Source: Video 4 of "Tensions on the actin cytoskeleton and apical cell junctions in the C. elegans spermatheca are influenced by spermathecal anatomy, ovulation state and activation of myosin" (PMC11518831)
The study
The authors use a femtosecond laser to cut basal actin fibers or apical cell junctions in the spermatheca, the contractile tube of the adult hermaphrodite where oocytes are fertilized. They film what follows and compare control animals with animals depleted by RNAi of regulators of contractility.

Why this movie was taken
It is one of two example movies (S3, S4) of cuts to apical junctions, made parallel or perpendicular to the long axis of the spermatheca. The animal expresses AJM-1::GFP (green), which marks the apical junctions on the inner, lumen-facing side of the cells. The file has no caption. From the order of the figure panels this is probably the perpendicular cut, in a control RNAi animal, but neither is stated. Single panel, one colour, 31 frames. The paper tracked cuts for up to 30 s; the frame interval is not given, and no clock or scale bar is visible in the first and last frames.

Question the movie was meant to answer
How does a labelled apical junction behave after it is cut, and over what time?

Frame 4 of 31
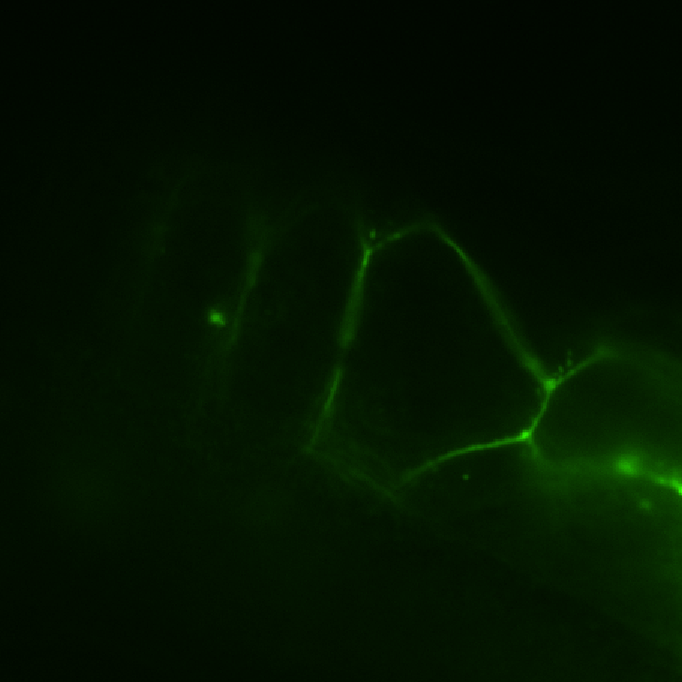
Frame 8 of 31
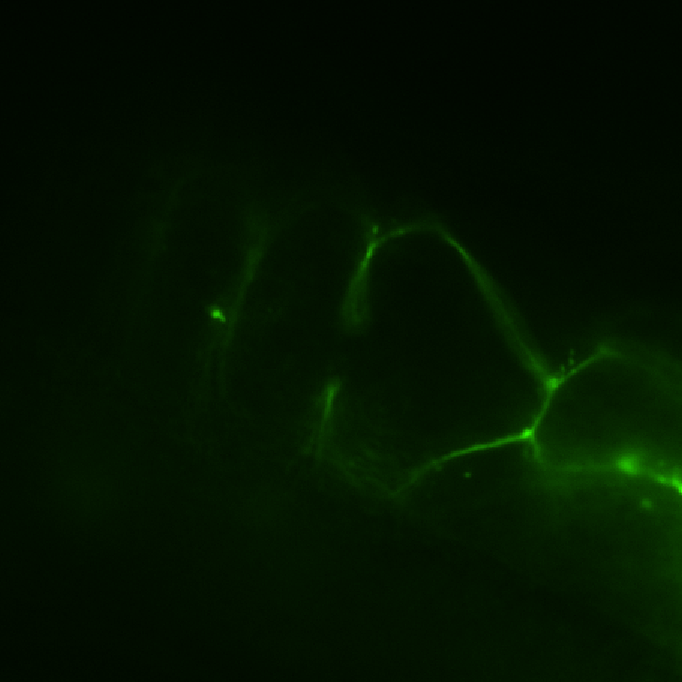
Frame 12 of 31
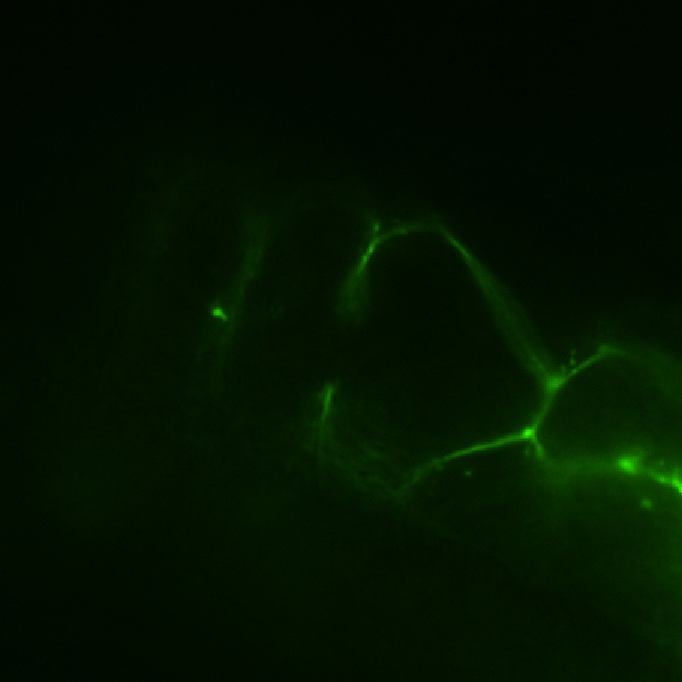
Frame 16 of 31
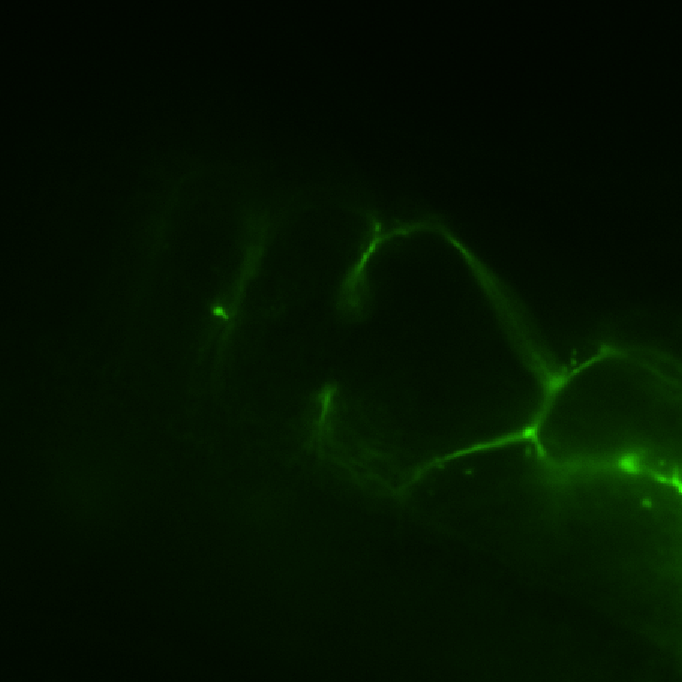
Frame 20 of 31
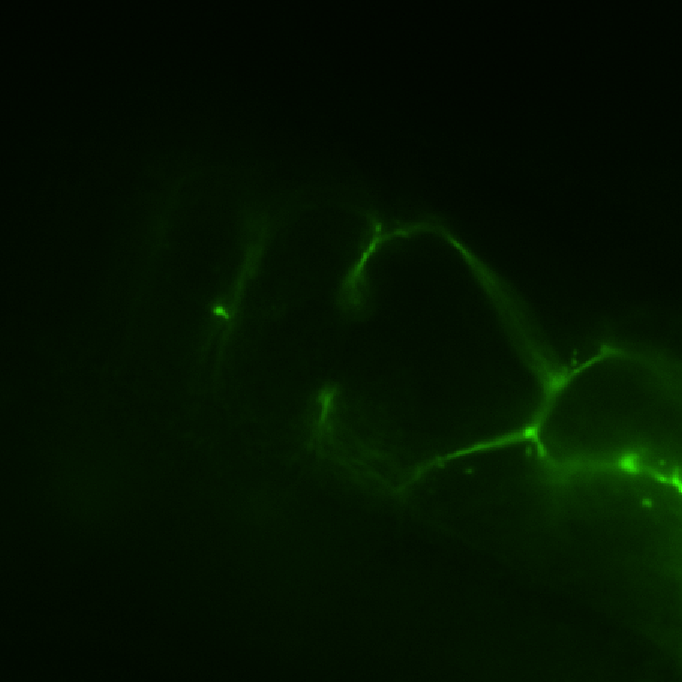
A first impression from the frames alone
A crisp AJM-1 line unravels into a persistent mesh of fine strands. Seen: a single crisp border at frame 1 becomes several faint strands by frame 4, before the main opening. The strands remain spread to the end without gathering again. Established: in spermathecal cells the AJM-1 junction covers much of the lateral side, so the line is a ribbon seen edge-on. Inference: loss of tension lets this ribbon lean or wrinkle and exposes either folds or a real strand-like substructure of the DLG-1/AJM-1 junction, normally hidden edge-on. If real, the junction's apparent sharpness would be a readout of tension. Tilt of the wall or defocus could also spread the line, although defocus alone should blur it and not resolve separate strands.

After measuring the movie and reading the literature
A border beside a cut shows hidden strands
When one cell border in the worm's sperm-storage tube was cut by laser, one neighbouring uncut border changed within about a second from a thin line to a wide band of faint strands, possibly because a broad striped junction tipped or moved in depth, which a single-plane movie of one animal cannot prove.

The cause of this change cannot be proved from the data: that needs images at several depths and a membrane marker, and the movie has neither.

The spermatheca is a stretchy tube whose cells are joined near its inner surface. Here one border of a large cell is cut by laser. The first reader noticed that the next, uncut border comes apart into strands.

That is seen, in 1 of 4 uncut borders measured in this movie and 0 of 3 in Movie S3. The band is 11.5 px wide at half height in frames 1-3, 23.5 px at frame 4 and 40 px by frame 6. Peaks across it rise from about one to two, at most four, a little above noise. The new pattern then persists to the end. It appears before the cut opens wide at frame 8, but after the cut line starts to dim at frame 3. A few parallel lines were already visible at one corner before the cut.

Movie S3 helps to say what the strands are. Two of three uncut borders there are broad and striped before any cut, with more stripe contrast than a smooth band plus noise. Published work says AJM-1 junctions span much of the side wall of these cells and are interspersed with gap junctions. So a striped ribbon is probably normal anatomy. The match is imperfect: the S3 lower ribbon has about half the contrast and fewer countable strands.

I infer, at about 55%, that the wall leans as the damage begins, so that a ribbon on edge is seen more on its face. Landmarks jump 2-4 px then. A change of depth is a serious rival, at about 25%: a blob sharpens, the left border already widens at frame 3, and brightness rises 16-24% when a fixed background is used. Blur alone does not make strands, and one adjacent border stays 7 px wide. Wrinkling stays open.

The other uncut borders do not repeat it: one widens slowly, one is unchanged, one splays only by eye. Two S3 borders become narrower after the cut. Sharpness as a tension readout is therefore not supported here.

The paper shows this animal in Figs 5B and S3A, with the spread border visible at 30 s and no comment. What remains new is one live example of a neighbour border changing appearance. It is a caution that single-plane retraction may include movement in depth.

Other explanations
1. Change of depth as the main cause (about 25%). For: field-wide jump at 3->4; left blob sharpens (peak 135, 153, 196 at frames 3, 4, 8); left border widens 19 to 23 px already at frame 3; brightness rises with fixed background; overall frame mean rises 18.9 to 19.2. Against blur alone: blurring the early image makes no strands and lower right keeps 7 px. A new plane across a sloping wall is NOT excluded and overlaps with the lean.
2. Slack folding or wrinkling (about 15%, may coexist). For: border ends come slightly closer (about 99 to 93 px by eye). Against: strands run mostly along the border. No membrane marker, so open.
3. Real splitting of the junction (about 4%). Against: done in 1-3 frames, no brightness loss, stable afterwards.
4. Noise, compression, dust rings (about 1%). Faint fixed rings near x380,y410 do not follow the border; pattern persists.

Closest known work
Nearest, opened in passages: PMC5148669. Smooth septate junctions with DLG-1/AJM-1 span much of the lateral wall of spermathecal cells, interspersed with gap junctions; EXC-6 forms wavy ribbons at the junctions; pleated septate junctions near the lumen unfold and refold with stretch. Same: broad, interrupted AJM-1 band. Differs: no cut and no live line-to-strands change.
PMC6473838 (passages opened): review; pleated junctions can stretch out and fly glial septate junctions go from wavy to straight. Same: stretch straightens junctions. Differs: other layer or animal, no release.
PMC11175506 (abstract only): fly junctions go from tensed to buckled in development.
PMC11518831, the source (opened): same images, no comment.
Left as new: one live example of such a border changing appearance within about 1 s of a nearby cut. Nine searches of titles and abstracts, so absence is weak.

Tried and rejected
Pure blur: blurring early frames gives no strands. Noise: stable pattern. My first claim that brightness is conserved within 10% depends on the background choice and is withdrawn. My first claim that S3 has strands equal to the mesh is narrowed: similar width, about half the contrast, fewer peaks. The claim that the left border fans out is by eye only. Strand counter gives 1.0 in the right border although faint lines are visible, so it misses weak strands. Split-frame agreement does not discriminate (null 0.89). Aligned-slice width of the mesh border locks onto single strands after frame 4 and was not used; the spot tracked in a check jumped to a border and was not used; the fixed spot in a check widens slightly (1.92 to 2.47 px), a small sign of focus change. An S3 background patch was clipped to zero.

